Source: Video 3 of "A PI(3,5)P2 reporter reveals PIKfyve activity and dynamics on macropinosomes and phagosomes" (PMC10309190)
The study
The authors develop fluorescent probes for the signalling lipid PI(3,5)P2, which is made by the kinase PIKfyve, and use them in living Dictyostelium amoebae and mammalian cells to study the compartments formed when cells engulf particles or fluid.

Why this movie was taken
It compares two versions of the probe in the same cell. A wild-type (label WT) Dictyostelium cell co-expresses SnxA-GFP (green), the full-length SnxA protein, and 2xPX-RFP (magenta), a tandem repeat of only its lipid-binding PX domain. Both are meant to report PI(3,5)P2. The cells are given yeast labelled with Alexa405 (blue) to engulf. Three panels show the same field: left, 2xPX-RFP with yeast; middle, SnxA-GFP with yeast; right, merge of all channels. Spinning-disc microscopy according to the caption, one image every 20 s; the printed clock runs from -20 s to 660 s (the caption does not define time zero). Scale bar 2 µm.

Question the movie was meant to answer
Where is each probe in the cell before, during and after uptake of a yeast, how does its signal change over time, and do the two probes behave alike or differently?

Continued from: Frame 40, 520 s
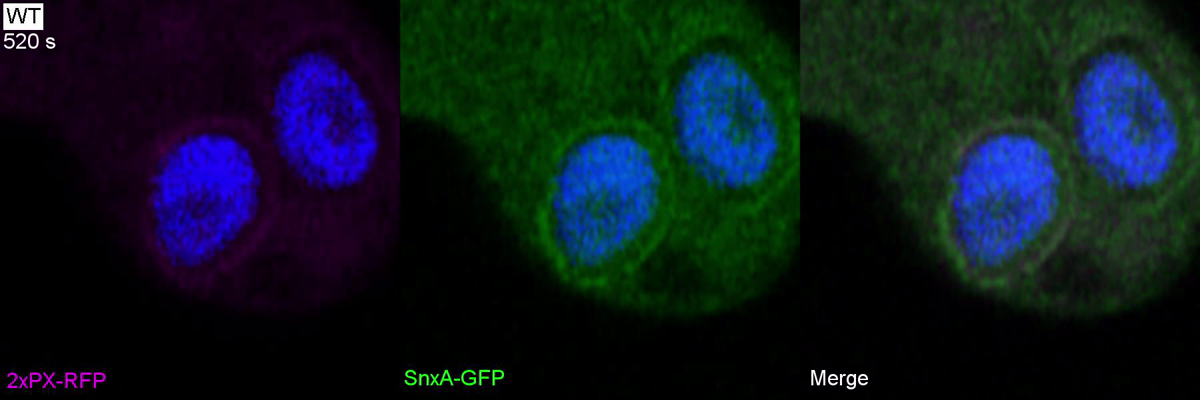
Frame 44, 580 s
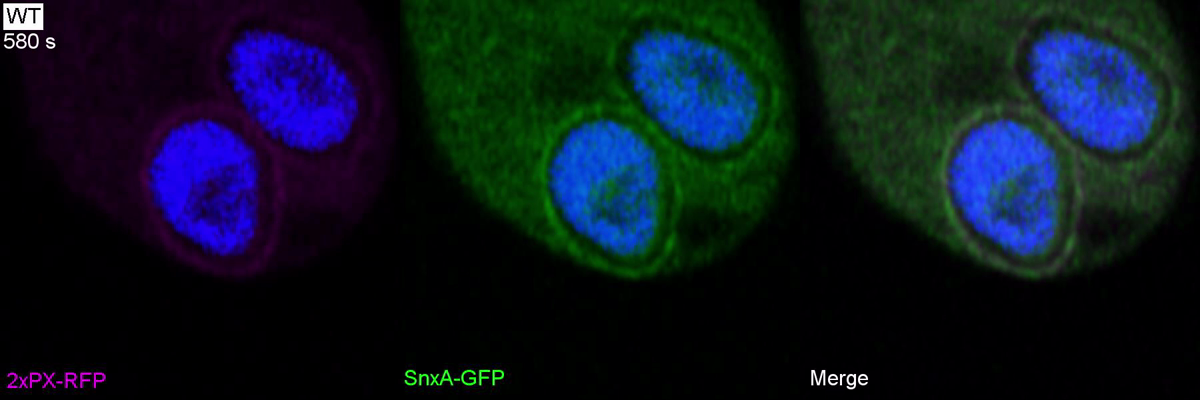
Both phagosomes still carry PI(3,5)P2, and the second is now marked more completely than before. Both probes outline most of its visible membrane by 580 s, about 40% above the cytosol, its strongest signal so far. 2xPX-RFP is as clear there as SnxA-GFP, which argues against early release of the PX domain. Whether the second phagosome gained more lipid or simply moved into better focus is unclear.

The first phagosome's rings also look sharper from 540 s and remain continuous and overlapping at 580 s, so part of the earlier fading was a focus effect. SnxA-GFP is still only about 1.6 times the cytosol, below its peak near 2.1, so some loss from the membrane remains likely.

A patch carrying both probes lies against the first phagosome at 540 s. At 560 s one is at its outer side and another at the second phagosome, but none stands out by 580 s. These may be docking vesicles; fusion is not resolved.

The amoeba brings the two phagosomes close together, their membranes still distinct, while the concave margin deepens to a notch at 560 s and fills into a smooth, convex edge by 580 s, probably as cytoplasm flows back around them. A second probe-poor vacuole appears between the phagosomes and the main cell body and enlarges by 580 s, while the earlier one remains beside the first phagosome.

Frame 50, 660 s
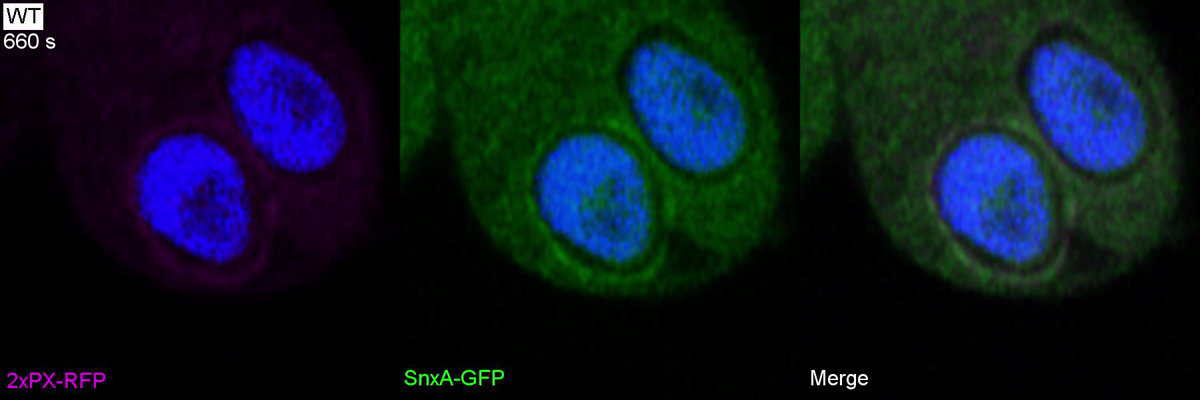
The first phagosome still holds PI(3,5)P2 at 660 s, about nine minutes after its first trace of probe. Its SnxA-GFP and 2xPX-RFP rings remain overlapping, although they are dim and broken in places by the end. Relative to the cytosol both are now lower than at 580 s, about 1.7 times for 2xPX-RFP and 1.3 times for SnxA-GFP, which suggests slow loss from the membrane beyond bleaching. The second phagosome's rim is still clear with both probes at 600 s but falls back to 10-20% above the cytosol by 660 s, so it makes no further lipid gain; focus prevents a firm claim of loss. Across the movie, the PX domain alone largely reproduces full-length SnxA's recruitment and retention; full release is not seen.

A compact spot beside the second phagosome at 600 s, strongest with SnxA-GFP but also carrying 2xPX-RFP, is gone by 620 s. It may be a passing vesicle; fusion is not seen.

The newer vacuole, first seen between the phagosomes and the cell body, is round at 620 s, reaches the cell edge by 640 s and is gone by 660 s, as the nearby margin draws inward. This is probably contractile vacuole discharge, and its life of about 100 s resembles that reported for contractile vacuoles of cells in water [PMC7262877], though it could have left focus. The older vacuole remains as a dark wedge beside the first phagosome.

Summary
After a Dictyostelium amoeba seals a yeast into a phagosome, PIKfyve is known from other work to convert PI3P on the new membrane into PI(3,5)P2, which pulls both probes out of the cytosol. Here the cup was open at -20 s and looked closed at 0 s, with both probes still cytosolic. A lag followed. A trace of 2xPX-RFP appeared at about 100-120 s, both probes formed a clear ring by 160 s, and the ring was complete by 200 s, at about 2.6 times the cytosol for 2xPX-RFP and 2.1 times for SnxA-GFP. This fits the roughly 120 s reported for SnxA-GFP [PMC13143211]. The rings stayed strong to about 340 s, then dimmed but persisted to 660 s. Bleaching explains much of the dimming, but the ratio to cytosol also fell, to about 1.7 and 1.3, so some real loss from the membrane is likely.

A second yeast looked enclosed by 160 s, but its phagosome gained only a faint rim of both probes from about 320-340 s and stayed weakly marked, most clearly at 580 s. Meanwhile the cell kept changing shape, small probe-bearing patches came and went, and probe-free vacuoles swelled and shrank.

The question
The movie answers this partly. Before and during uptake, both probes are cytosolic and mark neither the cup nor the plasma membrane (-20 to 80 s). Afterwards both move to the same phagosome membrane (120-200 s) and stay there together (200-660 s), so the PX domain alone largely reproduces the full-length protein's behaviour. Three differences are modest. 2xPX-RFP stands out more from the cytosol and was seen slightly earlier on the first phagosome (100-140 s), but not on the second, so the lead is probably one of contrast. Late in the movie SnxA-GFP's excess over cytosol falls more, to about a quarter of its peak against just under half for 2xPX-RFP. A diffuse area richer in 2xPX-RFP may be the nucleus, where this probe accumulates in mammalian cells [PMC12667876]. Release is unanswered: neither probe fully leaves. This movie has no PIKfyve-deficient control, but in the paper's companion movie of such cells SnxA-GFP stays cytosolic around yeast; one cell cannot establish general timing.

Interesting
1. The two phagosomes in one cytoplasm differ in PI(3,5)P2 signal: bright by 200 s on one, faint from 320-340 s on the other. PIKfyve or PI3P may be controlled locally or be limiting. I am confident of the difference, but not the cause, because the second sealing time is uncertain. Test: image volumes with PI3P and PIKfyve reporters in cells taking up one or two yeasts.

2. Small probe-bearing patches sit beside the phagosomes before, during and after ring formation (60, 120, 180, 440-500 and 540-560 s). In other work, PI(3,5)P2-positive macropinosomes dock and fuse with phagosomes at about this stage [PMC13143211]. Whether these patches do so is uncertain, since no fusion was resolved. Test: preload macropinosomes with dextran and image them quickly in three dimensions.

3. Vacuoles that change size exclude both probes and carry no rim, suggesting their membranes lack detectable PI(3,5)P2. They are probably contractile vacuoles. Late on there are two: one appears by 540-580 s, rounds up, reaches the cell edge at 640 s and is gone by 660 s, while the other remains as a dark wedge beside the first phagosome. Discharge of the first is likely but not proved. Test: co-express dajumin and vary osmolarity.

